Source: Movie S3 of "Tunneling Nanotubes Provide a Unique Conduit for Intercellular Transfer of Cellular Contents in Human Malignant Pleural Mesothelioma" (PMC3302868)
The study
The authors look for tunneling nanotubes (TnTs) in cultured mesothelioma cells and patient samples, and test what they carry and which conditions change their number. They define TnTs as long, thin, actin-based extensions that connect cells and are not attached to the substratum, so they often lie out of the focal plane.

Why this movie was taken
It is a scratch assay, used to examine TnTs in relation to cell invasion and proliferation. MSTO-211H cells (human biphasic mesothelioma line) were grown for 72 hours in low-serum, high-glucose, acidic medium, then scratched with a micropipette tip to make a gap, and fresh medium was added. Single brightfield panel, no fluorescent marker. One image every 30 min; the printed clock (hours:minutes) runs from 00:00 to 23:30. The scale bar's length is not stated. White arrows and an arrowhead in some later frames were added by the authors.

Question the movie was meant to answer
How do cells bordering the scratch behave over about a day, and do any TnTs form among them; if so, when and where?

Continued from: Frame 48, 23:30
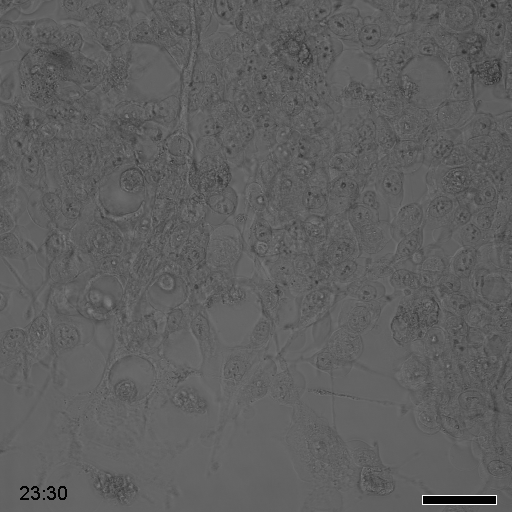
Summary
The scratch frees border MSTO-211H cells from their neighbours. In other wounded monolayers, such cells advance through actin protrusion, new adhesions and actomyosin contraction; this movie shows the shape changes, not the molecules. At 00:00 the border was heaped and rounded. By 02:00 it probed the gap with narrow processes, and from 06:30 to 08:30 flattened cytoplasm and then a nucleated cell body followed. A cell at the field edge probably divided between 05:00 and 06:30. From about 09:30 to 15:00, contraction and separation outpaced adhesion: broad contacts thinned into strands, several of which failed or faded. One long process, growing from the border since the first hours, came to span a cell-free space by 13:30 and stayed taut. A swelling left its far end around 16:00, travelled along it and stalled after 20:00. Blebbing and ballooning cells, seen from the early hours, became more widespread after 14:00, when the lone gap cell also collapsed. Motility had largely stopped after about 21:00, probably through general cell failure, and the gap remained unclosed at 23:30.

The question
The movie answers this partly. Border behaviour is clear: probing, partial advance, separation, then arrest (00:00, 08:30, 13:30, 23:30). Nanotube candidates appear among border cells beside the gap. A fine strand appeared at 09:30, where margins joined at 09:00 had parted, and lengthened with the space to 12:00. A second candidate crosses the same widening space from 13:30 and resolves into two strands at 15:00. One of these is the long process, which stayed taut to the end; the other, from the triangular cell, lost its far contact by 17:00 and spanned again after about 20:30, when a neighbouring cell met it. The long process began as an outgrowth, so both protrusion and separation, the two known routes (PMC13237313), may contribute. An earlier candidate, 03:30–07:30, was probably transient contact. Actin content, suspension and open continuity are not shown. Without controls, no link to invasion, proliferation or medium can be drawn.

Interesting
First, the swelling moved one way between 16:00 and 20:00, about a fifth to a quarter of a scale bar in most half hours, while the opposite cell's margin moved less. This could be cargo, a tension-driven bulge, a sliding strand junction, or the process's own gathered end retracting toward its origin. The movement is certain, its cause is not, and delivery was not seen. Membrane and organelle labels, faster imaging and myosin inhibition could separate these.

Second, the long process outlasted the collapse of the lone cell it lay against (14:00–17:00). It ended in a knot beside the remnant; at 18:30 a gap separated them, and by 19:30 the finer strand behind the knot had also pulled away, yet the line stayed taut. I am fairly sure of its persistence, unsure of its anchorage. Laser-killing one end while imaging actin and a photoactivated cytoplasmic dye would test it.

Third, cells stopped almost together after about 21:00, with pale cytoplasm and prominent nuclei. Exhausted medium, phototoxicity or loss of temperature or CO2 control could explain this. Arrest is clear; death is probable. A viability dye, medium replacement and unilluminated control wells would distinguish them.

